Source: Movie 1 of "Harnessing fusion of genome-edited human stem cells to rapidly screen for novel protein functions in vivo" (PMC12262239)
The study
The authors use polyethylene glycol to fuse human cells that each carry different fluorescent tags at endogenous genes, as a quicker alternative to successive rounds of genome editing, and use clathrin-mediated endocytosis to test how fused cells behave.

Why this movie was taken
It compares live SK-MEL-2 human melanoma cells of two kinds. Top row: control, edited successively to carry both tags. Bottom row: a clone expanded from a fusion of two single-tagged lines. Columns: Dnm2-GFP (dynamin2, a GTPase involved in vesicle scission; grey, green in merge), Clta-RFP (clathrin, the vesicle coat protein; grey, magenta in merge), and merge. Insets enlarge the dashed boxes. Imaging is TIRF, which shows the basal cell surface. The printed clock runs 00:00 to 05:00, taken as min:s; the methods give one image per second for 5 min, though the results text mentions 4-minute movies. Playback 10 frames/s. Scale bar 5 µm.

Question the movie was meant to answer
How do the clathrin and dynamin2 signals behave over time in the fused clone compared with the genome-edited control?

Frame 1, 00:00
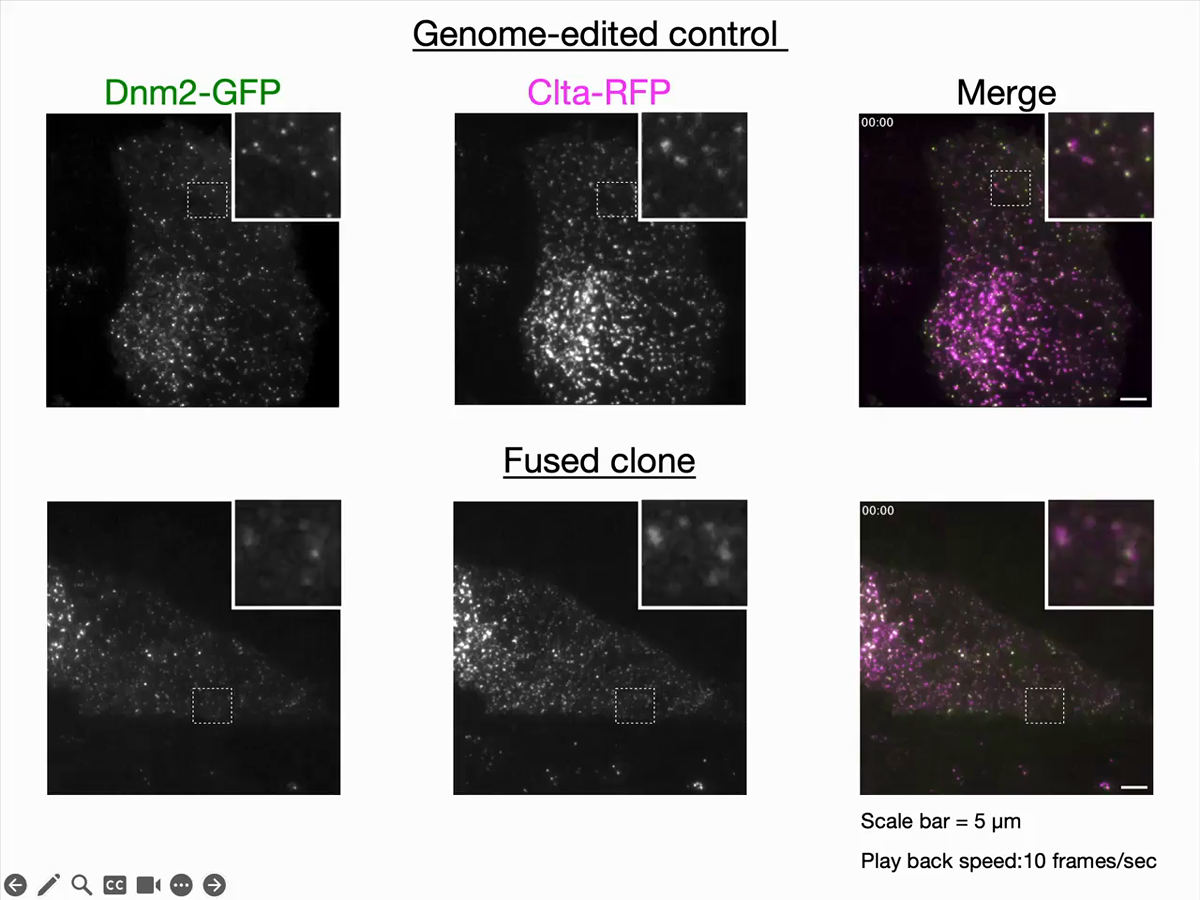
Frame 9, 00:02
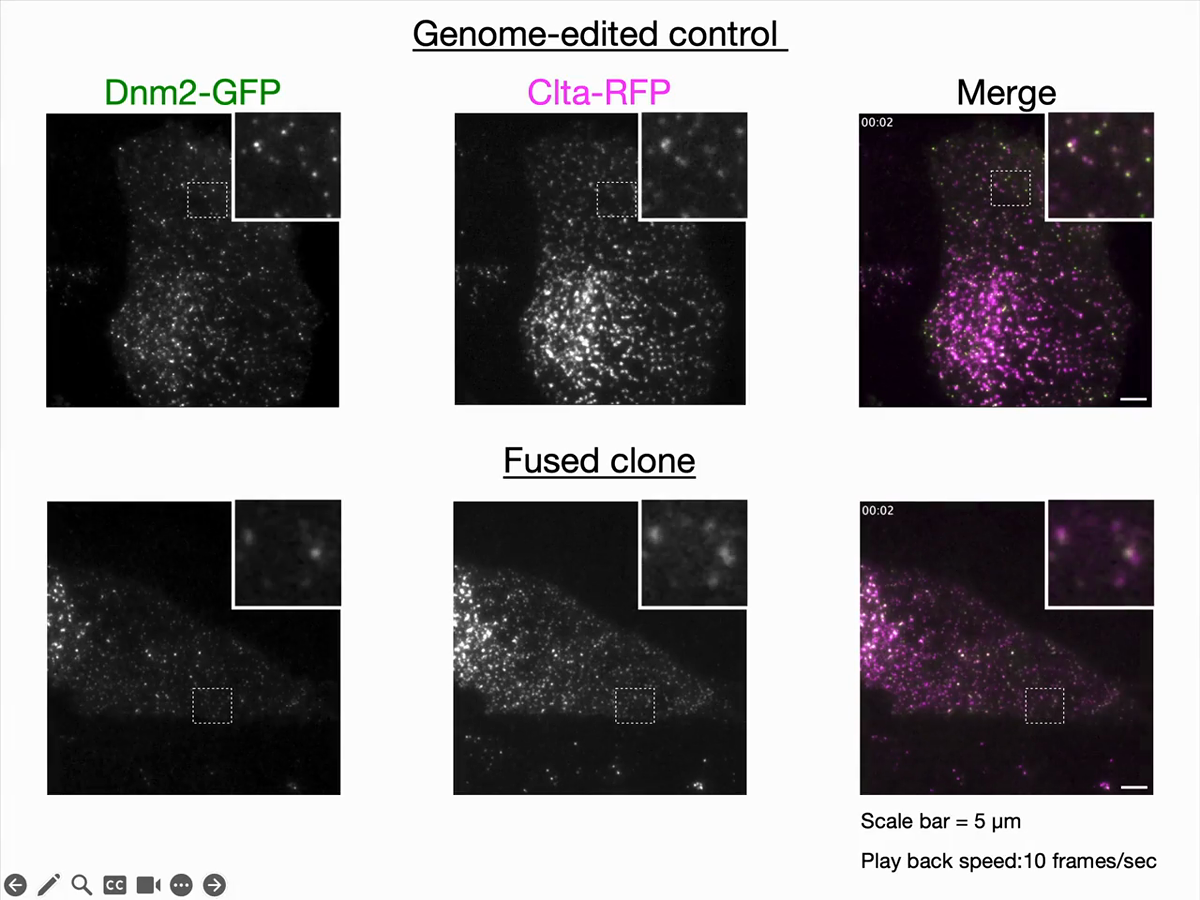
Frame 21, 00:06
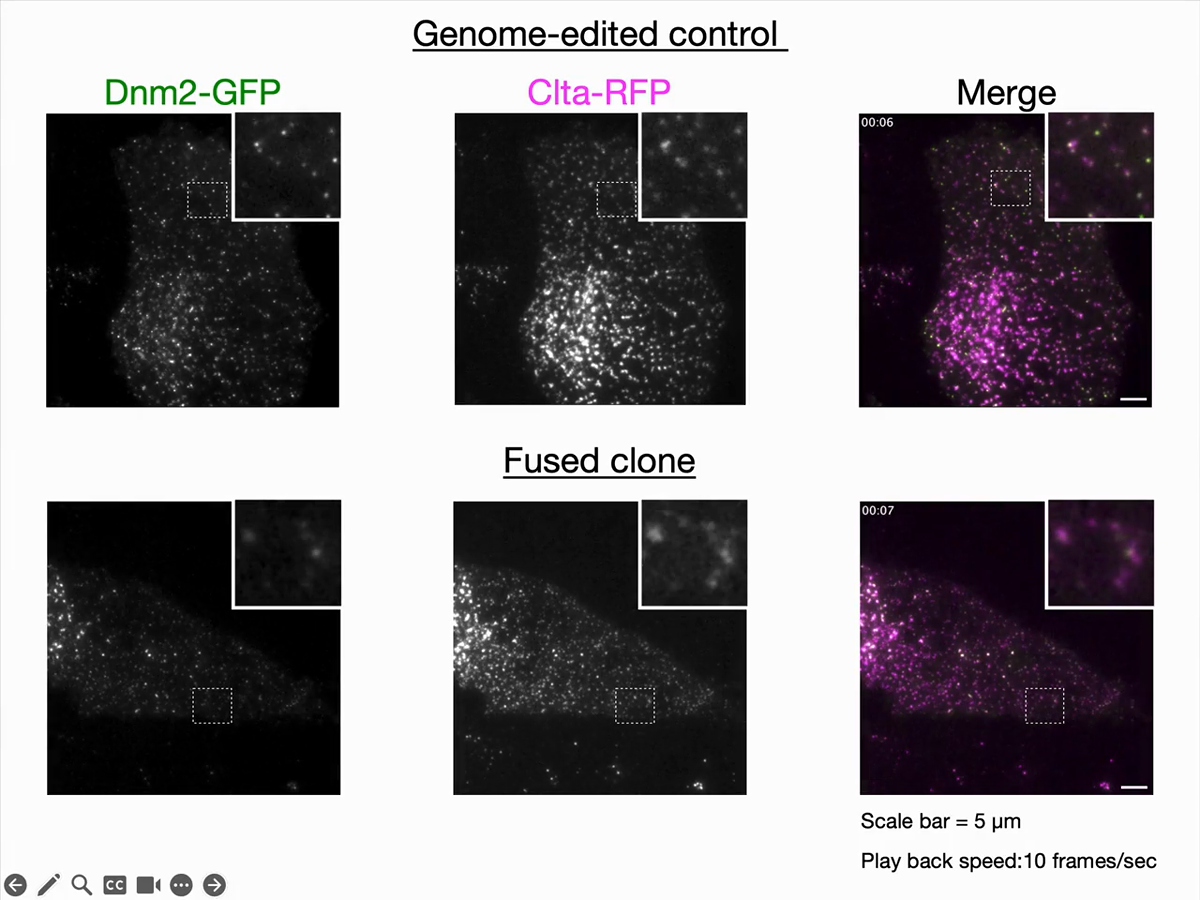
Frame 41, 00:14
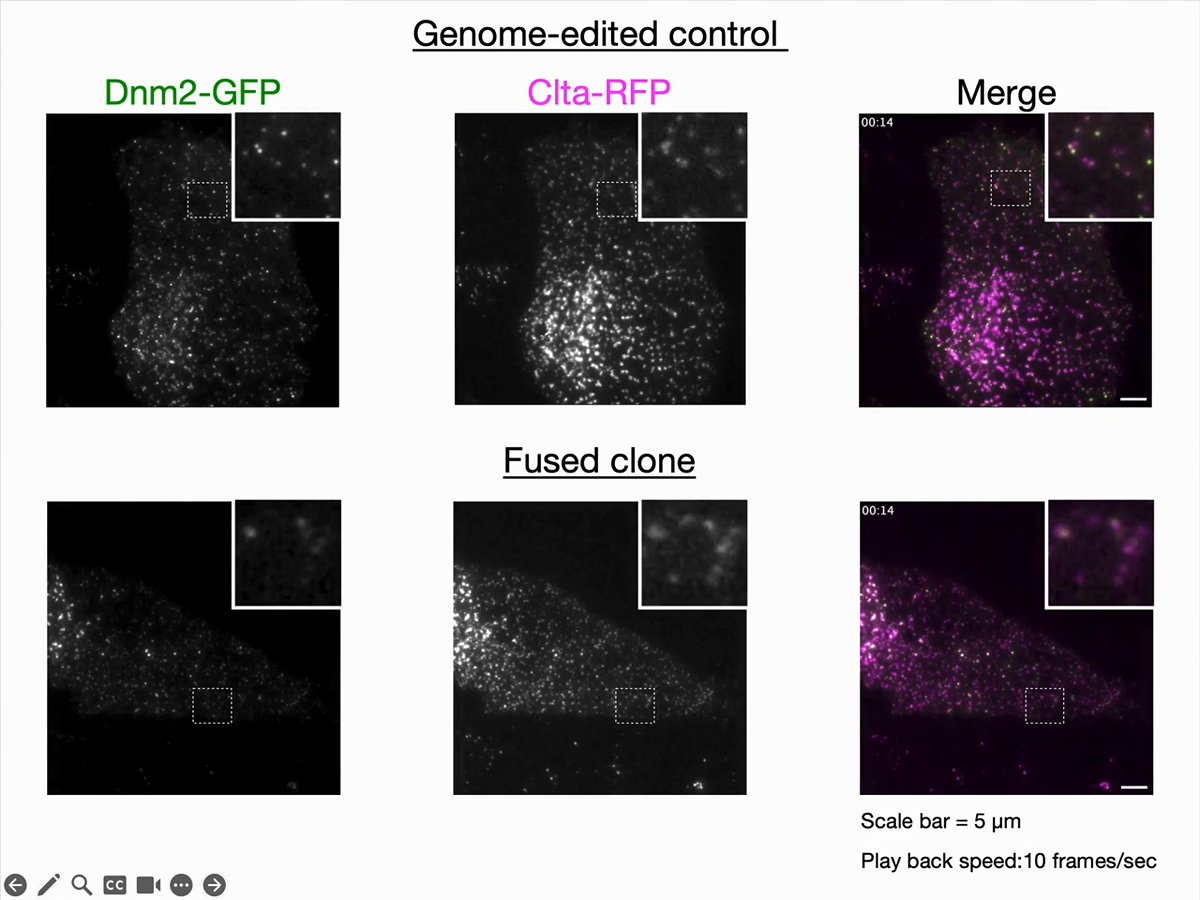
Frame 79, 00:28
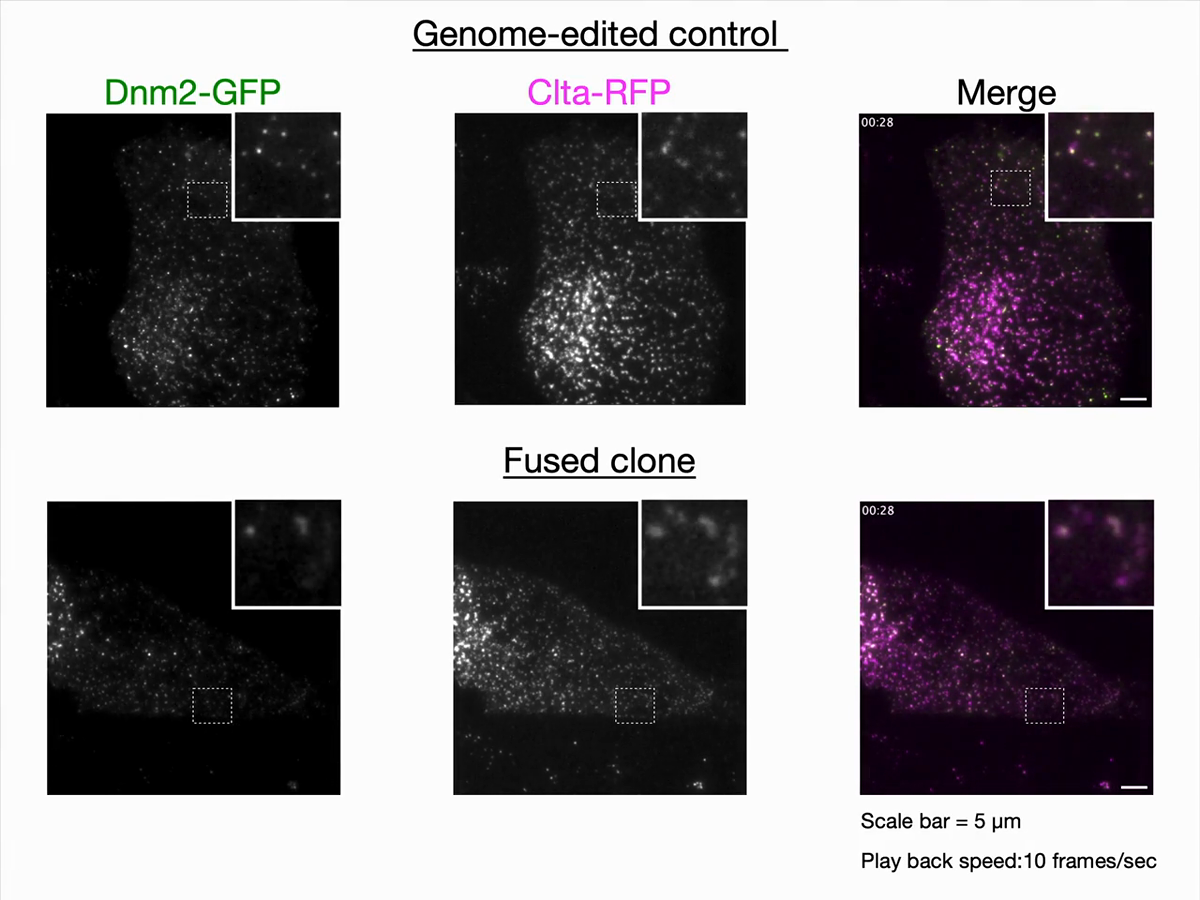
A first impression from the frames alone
Dynamin2 stays bright at two fixed interior sites for the whole five minutes. Frames: two sites hold strong dynamin2 from 00:00 to 05:00 while a third between them dims and most other dynamin2 spots come and go. They remain among the brightest in the interior although the cell as a whole dims. Known: dynamin2 at a productive pit normally bursts for tens of seconds. Inference: these could be stalled necks, flat plaques with continual exchange, hot spots releasing vesicles repeatedly, or actin-rich adhesion structures that recruit dynamin2. Being so few and staying in place, they look like a distinct class of site.

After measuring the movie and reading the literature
A few dynamin2 spots never switch off
In one melanoma cell from a fused clone, two clathrin-containing spots keep a high load of the vesicle-cutting protein dynamin2 for all five minutes while most others flash briefly; one spot in the control cell does the same, and such long-lived sites are already a counted category for this cell line.

Dynamin2 normally loads onto a clathrin-coated pit in a burst and leaves as the vesicle is cut free. The first reader saw two places in the fused melanoma cell where it seems never to leave. No turnover, cargo or actin test is possible here, so what follows is about behaviour, not mechanism.

The observation holds for 2 of 2 sites in one cell. After drift correction both exceed the interior 90th percentile in every frame and hold the top two ranks in 22 of 22 time blocks. Neither ever halves within ten seconds, whereas 17 of 25 ordinary sites do. Ordinary excursions last a median of 4.8 s. The right site keeps its level; the left fades by about a quarter together with its clathrin. The third site was misread: it flashes at 82 s and persists.

Could these be ordinary bursts following one another? Summing real bursts from the same cell at the required rate almost never gave traces as steady as those observed, at any of three sites including one in the control. Small or regular releases remain possible, as 30% falls occur.

Are they peculiar to the fused cell? Not strictly: one control site is just as steady. But bright persistent sites are commoner in this fused cell, 15 against 1 at twice the median level and 6 against 0 outside the crowded zones; only at the lowest threshold are the counts comparable, 33 against 22. With one cell of each kind this cannot be attributed to fusion. Movie 2, in another cell type, had none in two cells.

The source paper has the category. It defines persistent tracks and plots their ratio in Fig. 1F, where clone 3 is about four-fold above the control and clones 1 and 2 are not different. Its averaged traces (Fig. S1D) use sites of 20-180 s, so the dynamin2 behaviour of persistent sites is not shown. The nearest opened paper describes long-lived clathrin plaques carrying dynamin2 that peaks before dissolution; steady Dyn2 is also known at some caveolae.

My reading, at about 65%, is that these are members of the known persistent clathrin population with dynamin2 continuously present. Whether dynamin2 exchanges there is unresolved: two sites do not fade and one does. Evidence against bleed-through is only moderate, since the apparent divergence of the colours at the right site is not significant. What is left as new is small: a quantified, non-bursting dynamin2 trace at two sites, with one match in the control. The sites are real, of a known kind, and of modest interest.

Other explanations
1. A stream of ordinary full-size dynamin bursts at one place (about 7%). Tested: summing real bursts from the same cell (44 fused, 171 control templates) at the rate needed (3.5-6.5 per minute) gives a median CV of 0.29-0.43, against 0.11-0.15 observed; at most 0.1% of 1,000 simulations were as steady at any of 3 sites. This rules against random independent bursts of ordinary size. It does not rule out many small or regularly timed releases; 30% falls occur 5 times at each fused site.
2. Several small pits in a cluster, overlapping (folded into the main reading; the optics cannot separate them).
3. A state enriched or caused by fusion or by this clone (about 12%). For: the excess of bright persistent sites and Fig. 1F clone 3. Against: one control site is equally steady, clones 1 and 2 match the control in Fig. 1F, and n = 1 cell each.
4. Stalled neck with a dynamin collar (about 5%). For: compact and steady. No scission or neck probe.
5. Adhesion, podosome or caveola (about 5%). Stable Dyn2 occurs at a subset of caveolae. Against: strong clathrin at 2 of 2 sites. No marker.
6. Aggregate, autofluorescence or bleed-through (about 5%). Against: green/red ratios differ (1.67 and 1.09, control 2.53). In its favour: the left site's two colours fade together (r = 0.84), and the apparent anticorrelation at the right site is not significant (r = -0.41, p = 0.33), so this is less firmly excluded than I first wrote.
7. Drift, splicing or display artefact: rejected.

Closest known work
Nearest: PMC2731173 (opened, passages): long-lived clathrin plaques at the adherent surface carry dynamin2-EGFP, most strongly just before dissolution. Same: clathrin persistence with dynamin2. Left as new: steady high endogenous dynamin2 for a whole 5 min at 2 sites, with no terminal peak seen.
PMC12262239 (source, opened): same lines, persistent tracks as a ratio only.
PMC5511353 (opened, passages): dynamin II in pits and plaques of HeLa cells, plaques as hubs; fixed super-resolution.
PMC3323523 (opened, passages): dynamin1 flickers at clathrin structures that survive non-terminal scission in 3T3 cells.
PMC9929934 (opened, passages): Dyn2 stably held at a subset of caveolae without bursts; caveolin rather than clathrin.
PMC9217951 (opened, passages): stalled CME sites with a plateau of about 10 s, much shorter.
PMC2409078 (opened, passages): dynamin flashes in PC12 cells.
PMC3857171: abstract only. Doyon et al. 2011 was not found by search; known only as cited by the source.

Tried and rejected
Fixed apertures gave a false rise at the right site in the first 40 s, removed by drift correction. A third site that just dims: wrong. Equal density of persistent sites in the two cells, my first claim: withdrawn, it holds only roughly and only at the lowest threshold. Dynamin varying independently of clathrin at the right site: withdrawn, p = 0.33. The first burst simulation had only 3 templates; replaced by one with 44 and 171. Absolute exclusivity to the fused cell: rejected, 1 control site. FRAP, cargo, actin, paxillin and caveolin tests cannot be run on this file.

